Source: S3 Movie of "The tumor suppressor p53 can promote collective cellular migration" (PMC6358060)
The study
The authors compare human carcinoma cells with and without the tumor suppressor p53 in several migration assays, including confluent 2D cell layers and 3D multicellular spheroids in collagen. They use two lines, the bladder carcinoma EJ and the colorectal carcinoma HCT116.

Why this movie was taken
It is the 3D spheroid assay for EJ cells. Cells were grown for 48 h in an ultra-low attachment plate to form a spheroid, which was then embedded in 1.5 mg/ml collagen; imaging began after about 1 h of gel setting at 37°C. Two spheroids are shown side by side: left, EJ p53 on (p53 expressed, no doxycycline); right, EJ p53 off (p53 switched off by doxycycline in a Tet-off system). Images are greyscale transmitted light from a Leica DMI8 microscope, with no fluorescent marker. The printed clock runs from 00:00 to 16:30, apparently hours:minutes, over 34 frames (about 30 min apart). Scale bars 100 µm.

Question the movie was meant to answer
How do the spheroid and its cells behave in the surrounding collagen over time, and does this depend on p53?

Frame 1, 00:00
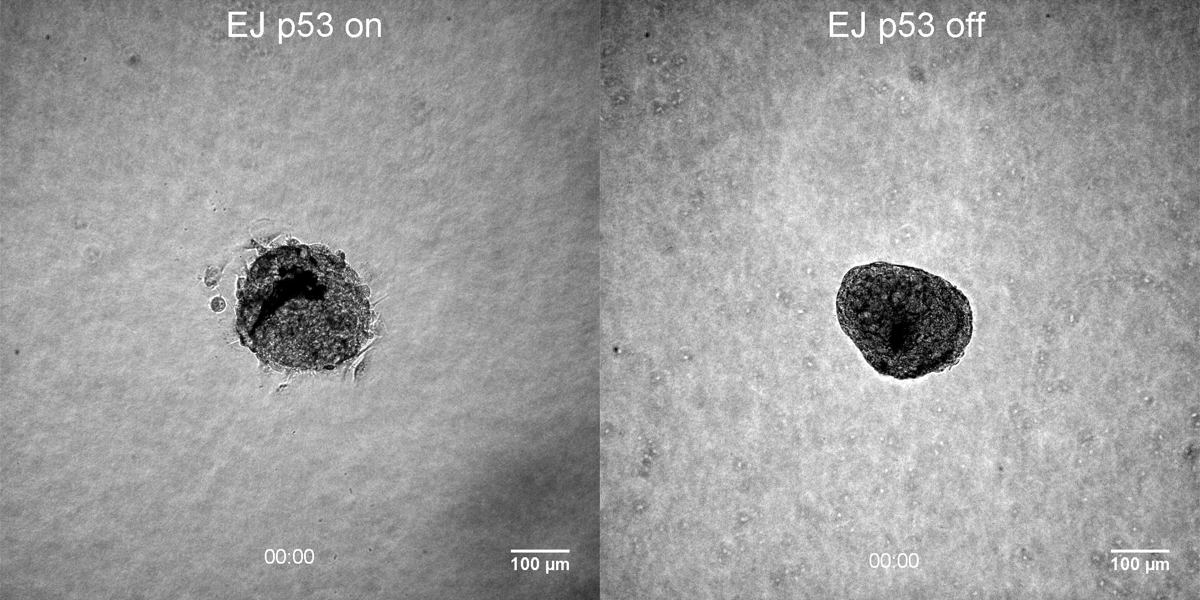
Each spheroid is a ball of EJ bladder carcinoma cells held together by cell-cell adhesion and contractile tension, now surrounded by a fibrous collagen I network. To invade, a rim cell must push out actin-driven protrusions, grip fibres through integrins, pull with actomyosin, and squeeze through or digest the mesh while loosening or keeping its hold on its neighbours. p53 is a transcription factor best known for arresting the cell cycle, and in EJ cells its re-expression has been reported to induce senescence. Elsewhere, p53 loss often promotes invasion, so the assay asks whether p53 also changes how cells leave the mass, singly or as a group.

The two spheroids start at similar size, roughly 200 µm across, but their margins already differ. The p53-expressing rim cells have begun engaging the matrix: thin, spiky processes and elongated cells project around much of the edge, and a few rounded bodies, either detached cells or debris, lie just outside. The p53-off spheroid is compact, with a smooth, sealed border broken only by slight roughness at one lower flank. Because the gel set for about an hour beforehand, the p53-on cells may simply have started earlier, or that spheroid may have been looser from formation. The darkest interior patches probably reflect thickness or folding; without a viability marker, they cannot be read as dead cells.

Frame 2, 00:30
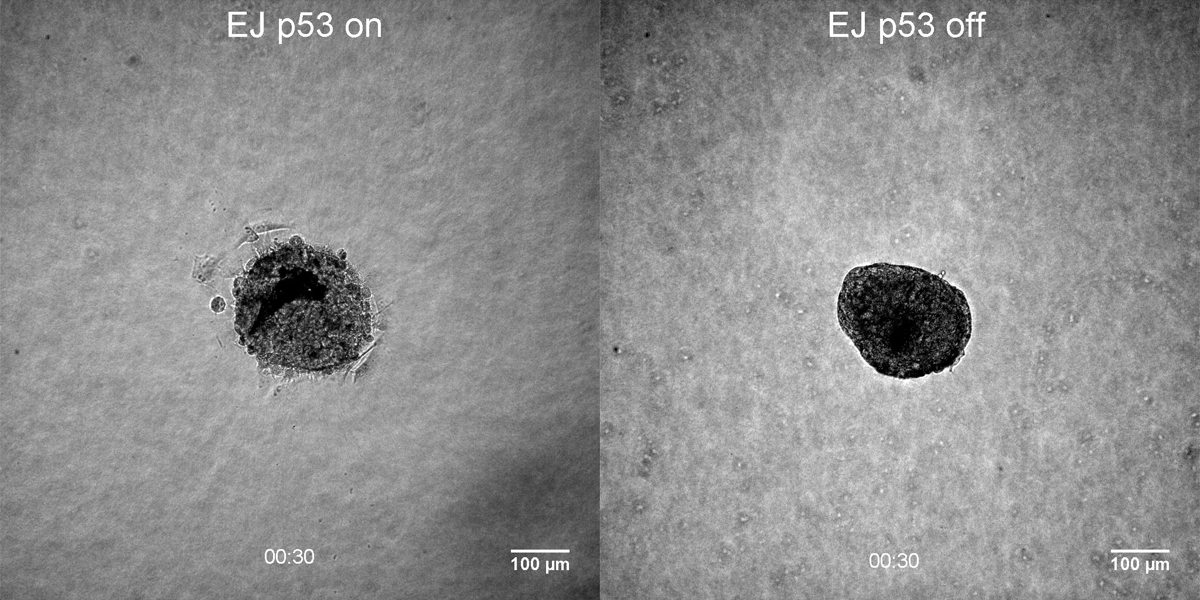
The p53-expressing rim cells are extending further into the collagen, while the p53-off cells still hold together as a sealed mass. On the p53-on spheroid's upper-left side, elongated cells now reach farther from the edge, and fine processes still fringe the lower and right margins. One of the outlying bodies has become flatter and more irregular, so it is probably a living cell spreading on fibres rather than debris; its round neighbour is unchanged and remains ambiguous. Such reshaping within half an hour fits actin-driven protrusion and integrin grip, and is too fast to need cell division.

The p53-off spheroid has barely changed in size, and its outline is slightly rounder, possibly because surface tension and contractility are smoothing it. A knob roughly 10 µm long has appeared on its upper-right margin, either a bleb or a first protrusion, and the rough lower flank persists. Its darker interior could be compaction or focus, so I would not read it as death.

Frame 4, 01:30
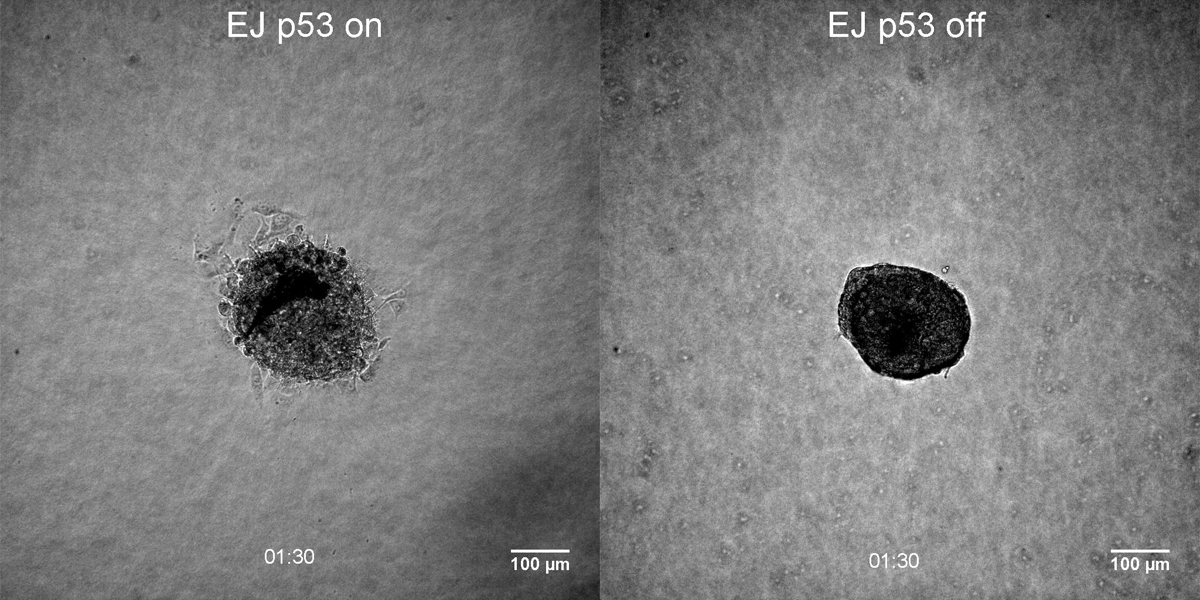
The p53-expressing rim cells are turning early probing into real outward migration, now on more than one side. On the upper left, elongated cells form a loose, interlinked fringe reaching roughly 80 µm from the mass. On the right flank, a rounded cell bulged out by 01:00, and branched processes extend there by 01:30. That sequence fits a cell rounding out of the rim, then gripping and pulling on fibres. The ambiguous round body on the left now touches the rim, either overtaken by spreading neighbours or drawn in by tension.

The p53-off cells still hold their compact mass, with almost no change in size, but are starting to test the matrix: a thin process of about 15 µm persists at the lower flank, and fine spikes have appeared on the left margin. The upper-right knob has moved off as small, separate beads, so it was probably a shed fragment or debris rather than a first protrusion.

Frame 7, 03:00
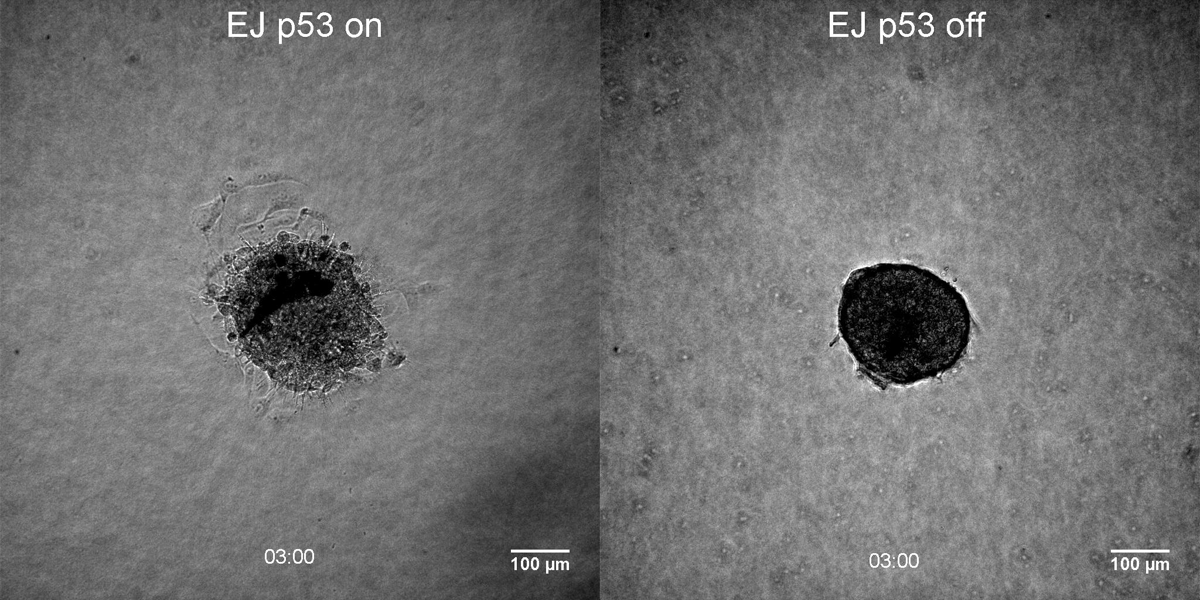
The p53-expressing cells now spread broadly as they leave. On the upper left, the fringe of elongated cells has opened into wide, thin sheets with smooth, curved leading edges about 100 µm from the mass. Similar thin sheets line the left and lower flanks. This probably reflects actin-rich lamellae anchored by integrins, with neighbours still partly joined. Such flat shapes could also mean spreading along a gel or dish surface, so not all of this outgrowth need be true 3D invasion. At the lower right, an oval cell lies just outside the rim at 02:00, rounds up against it by 02:30, then spreads a ragged outer edge by 03:00. Early contact with the mass can therefore be lost and regained, and rounding is brief.

The p53-off mass keeps its overall width but rounds up as its lower-left indentation fills and its paler upper-left lobe blends in. That fits surface tension and contractility, though rotation is possible. Its rim cells nevertheless probe more: the left spikes have become a stout process about 20 µm long, a ragged layer lifts from the lower-left edge, and a fine process appears on the right. p53 loss has therefore not abolished protrusion, but these cells have yet to break away.

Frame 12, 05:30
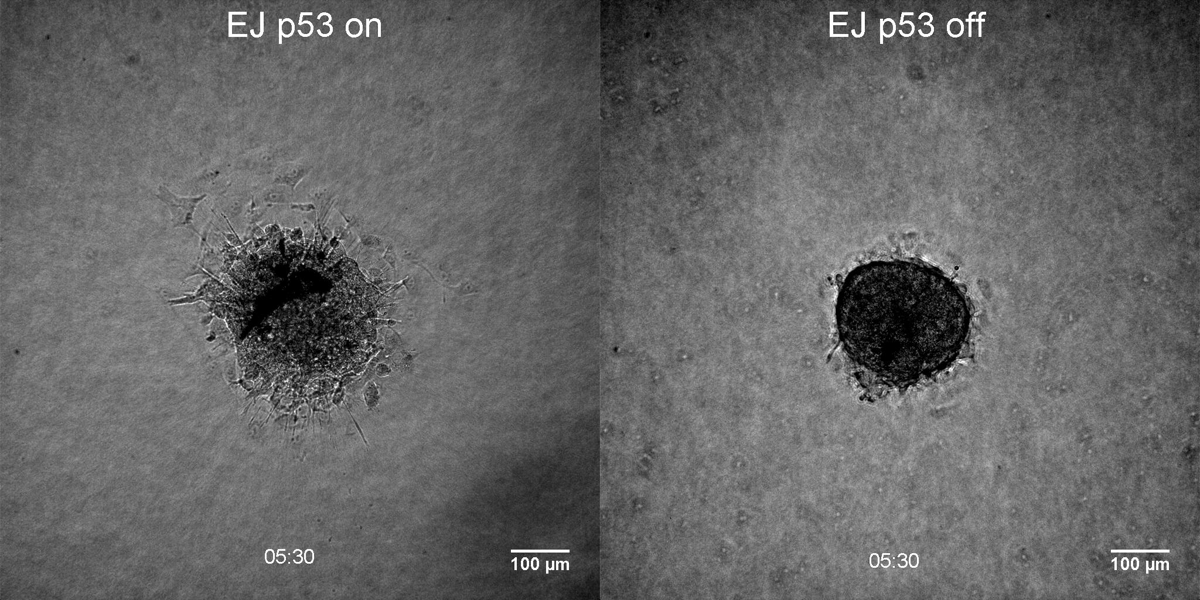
The p53-expressing cells are now letting go of one another. The broad upper-left sheets have broken up into separate stellate or spindle-shaped cells, the farthest about 100 µm from the rim. On the right, the early process resolves into a spindle-shaped cell clear of the mass by 04:00, which then moves farther out and fades, probably leaving focus. Narrow radial processes bristle from the left and lower rim, where cells are also loosening into distinct bodies. Traction on the matrix probably outweighs cell-cell adhesion here, giving scattered rather than cohesive migration.

The p53-off rim has moved from isolated probing to widespread outgrowth. A tuft appears at the top by 03:30, the lower-left layer becomes knobbly, and by 05:30 a ragged fringe surrounds most of the spheroid, reaching about 40 µm at the top. Faint patches just beyond it may be cells spreading out of focus. The dense core barely changes, so mainly surface cells are mobilising. Small rounded knobs could be blebbing or dying cells. p53 loss therefore coincides with delayed, shorter outgrowth, not absent outgrowth.

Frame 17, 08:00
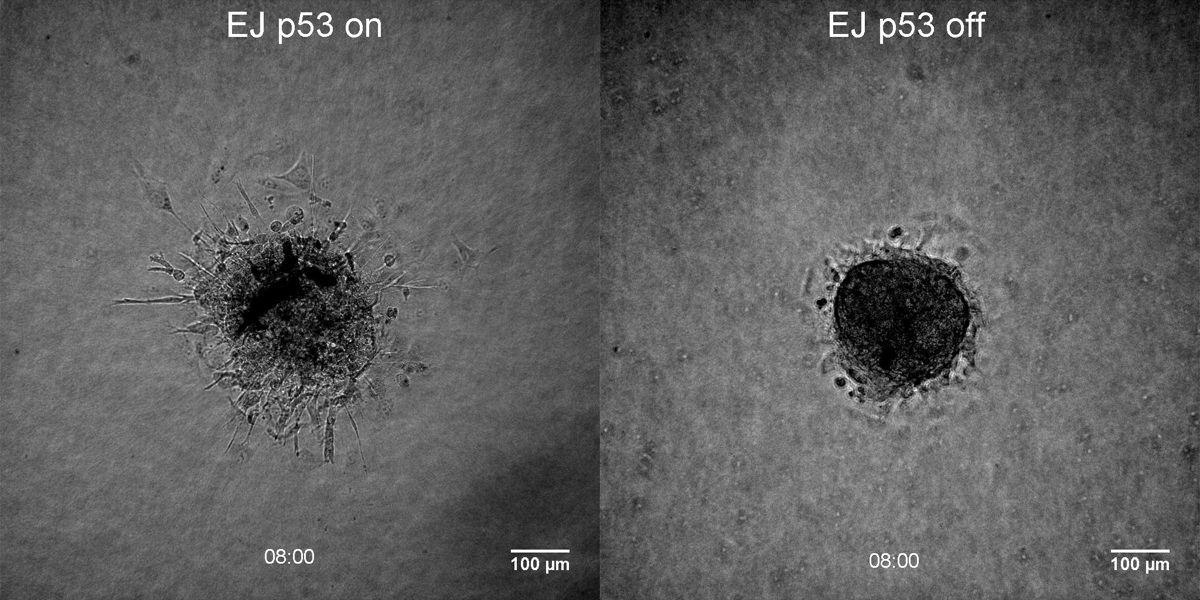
The p53-expressing cells are now migrating as individuals, each polarised along its own path. The upper-left stellate cell becomes a spindle, then moves outward trailing a long thin tail toward the rim, its body about 140 µm away by 08:00. This suggests front traction outpacing rear release. On the left, a straight process lengthens by about 80 µm, probably with its cell following aligned fibres. The right-hand spindle cell is sharp again from 06:00 and ends about 150 µm out, supporting movement through focal planes. Rounded cells now dot the upper rim; division, death or a rounder migration mode could each explain them.

The p53-off fringe widens from about 45 to 70 µm at the top, where the faint patches resolve into spreading cells with curved edges, still crowded near the rim. Dark round bodies appear among them on the left, lower left and finally top, perhaps mitotic or dying cells. The core keeps its size, though its upper and lower borders turn grainier as surface cells loosen.

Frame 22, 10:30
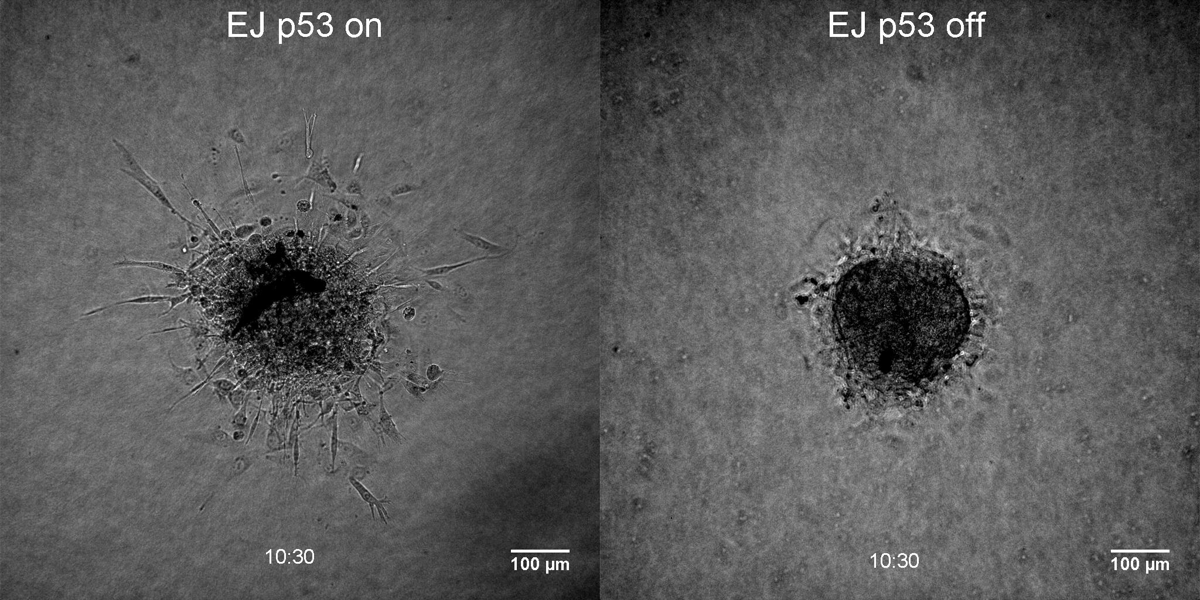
The p53-expressing cells are completing single-cell escape, from anchored protrusion to detachment. At the lower rim, one elongated cell broadens and branches its front by 09:00, then separates; by 10:30 its forked leading end has advanced roughly 140 µm, probably as integrin-anchored traction overcomes its rear attachments. The upper-left cell narrows into a long spindle whose front advances about 50 µm while its nucleus-bearing part hardly moves, so it is stretching more than travelling. Another leader on the left extends about 60 µm. Above the rim, a flat triangular cell gives way to an oval one by 09:30, which elongates at 10:00 and is replaced by an angular one at 10:30; if these are one cell, its rounding is reversible within an hour. At the lower right, among flat cells, a round cell appears by 10:00 with a small bead beside it and is still compact at 10:30. A rounder migration mode, mitosis or early death could explain it.

The p53-off fringe lengthens from about 70 to 100 µm at the top, but its cells remain crowded around a core of unchanged size. The dark round bodies at the top and lower left give way to smaller beads, while those on the left form a clump. That favours fragmentation of some dying cells over mitosis, without proving it. Outgrowth continues, but dispersal still lags.

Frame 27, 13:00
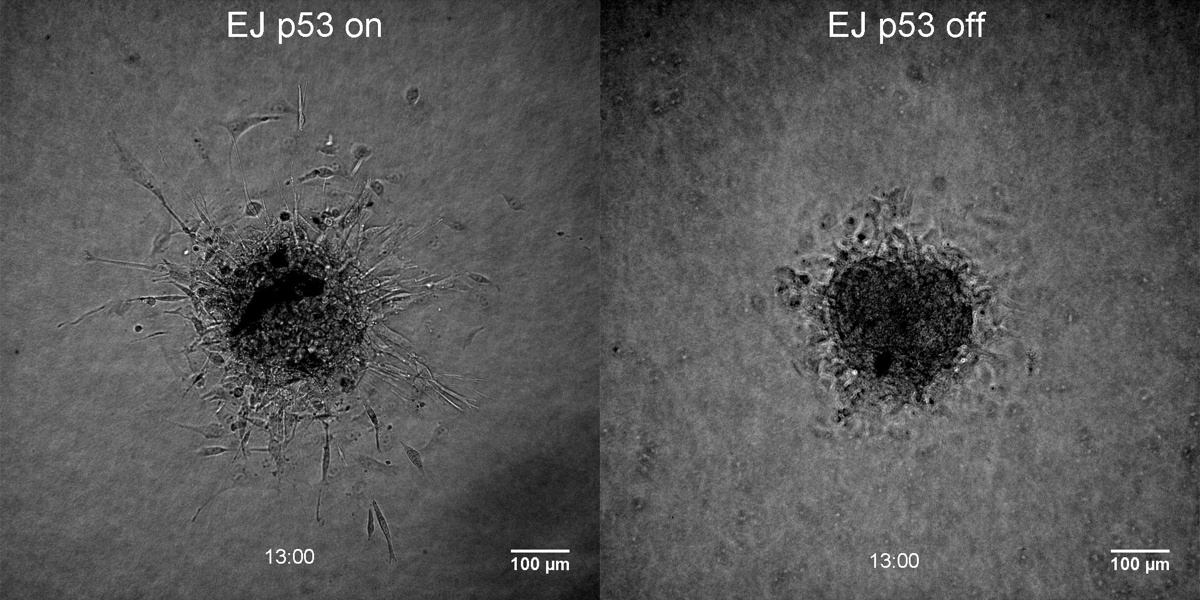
The p53-expressing cells keep dispersing, now in several forms. Above the rim, one cell spreads a broad front by 13:00 and is joined by a thin thread of roughly 150 µm to a rounded cell at the rim; the thread may be its own stretched tail, or a process of the rim cell. To its right, a compact, rounded cell travels about 120 µm outward from 11:00, supporting a rounder migration mode, although passive drift is possible. Several near-parallel spindle cells emerge at the lower right by 12:30, probably following aligned collagen. The forked lower cell, a single body until 11:00, parts into two adjacent spindles by 12:00. Two cells travelling together, an unseen division, or a branch pinching off as a fragment could each explain that. The upper-left leader, by contrast, barely advances.

The p53-off outgrowth changes in two ways. Near the core, the fringe fills out with radially elongated cells, and the core's crisp border breaks up from about 12:00, so more surface cells are loosening while core width stays nearly constant. Farther out, the sharp tuft at the top hardly lengthens, but faint cells outside the focal plane now lie up to about 150 µm from the mass, so its outer edge is still moving outward. The left clump of dark bodies spreads and pales, leaving its fate unresolved.

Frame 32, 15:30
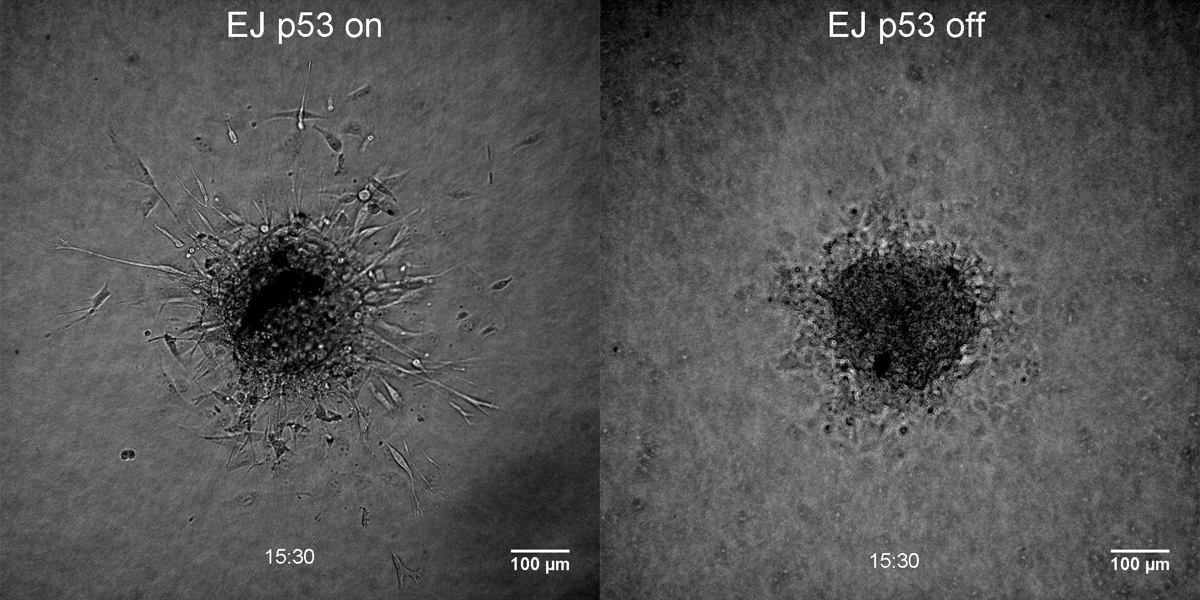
The p53-expressing cells are releasing their rears and dispersing further. Above the rim, the long thread lets go of the rim by 14:00, and its bulb-like inner end recoils outward by about 75 µm in that first half hour, then more slowly. This fits late adhesion release from a stretched tail, although the broad-fronted cell has left the focal plane. On the left, one cell pulls free as a stellate body still extending outward, while a longer process nearby gains about 50 µm. Of the paired lower spindles, one advances roughly 70 µm while the other shrinks to a short, granular remnant by 15:30, probably dying or never a complete cell. Far out on the upper right, a spindle-shaped cell comes into focus and is nearly 390 µm from the core at 15:00. At the lower left, a spindle-shaped cell becomes two touching round bodies at 15:30. This may be a division, though fragmentation or two cells meeting is possible; p53 arrest need not be complete.

The p53-off cells advance in a more crowded way. Faint cells form a more continuous cobblestone-like apron, clearest at the right and lower right, probably a cohesive layer outside the focal plane. A few faint cells lie beyond it at the top, the outermost about 200 µm from the mass, so some do disperse. The core barely widens and its edge loosens further. The left clump has scattered into small beads, favouring fragmentation of some cells.

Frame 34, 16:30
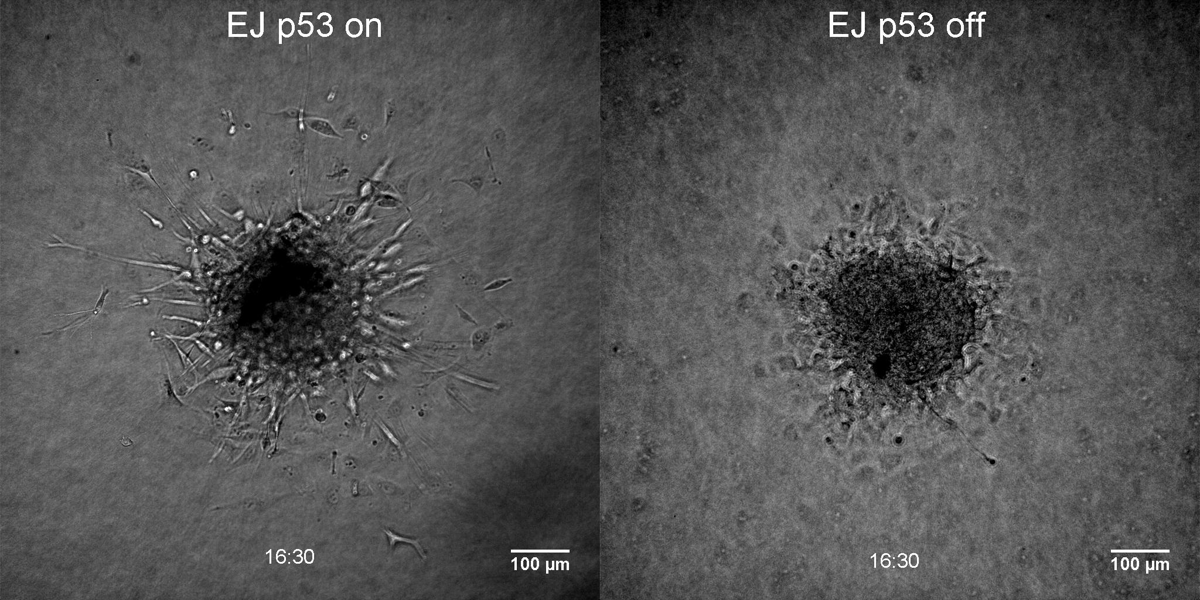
The p53-expressing cells end the movie still dispersing one by one. The surviving cell of the lower pair, now about 320 µm from the core, grows four processes by 16:00, then has three points and lies slightly closer in by 16:30, probably as it tests and drops adhesions. Its former partner remains a small bright remnant. The upper-left leader shortens into an angular body, which fits rear release, and flat cells spread beyond the right rim. A focus shift makes the rim cells look thicker. The paired round bodies at the lower left stay compact at 16:00 and fade with that focus shift at 16:30 to a pale outline. They never move apart or respread, so a division is not confirmed.

The p53-off cells keep their crowded apron and stable core, with a few faint cells still about 200 µm out at the top. One element stands apart: a thin strand emerges from the lower right by 16:00, its dark bulb reaching about 140 µm from the core by 16:30. At roughly 100 µm in half an hour, it outpaces every neighbour, and a small thickening marks where the bulb lay at 16:00. A fast rounded cell trailing a tether or a displaced fragment could explain it.

Overall, p53 loss here accompanies slower, more cohesive outgrowth, in one spheroid per condition.

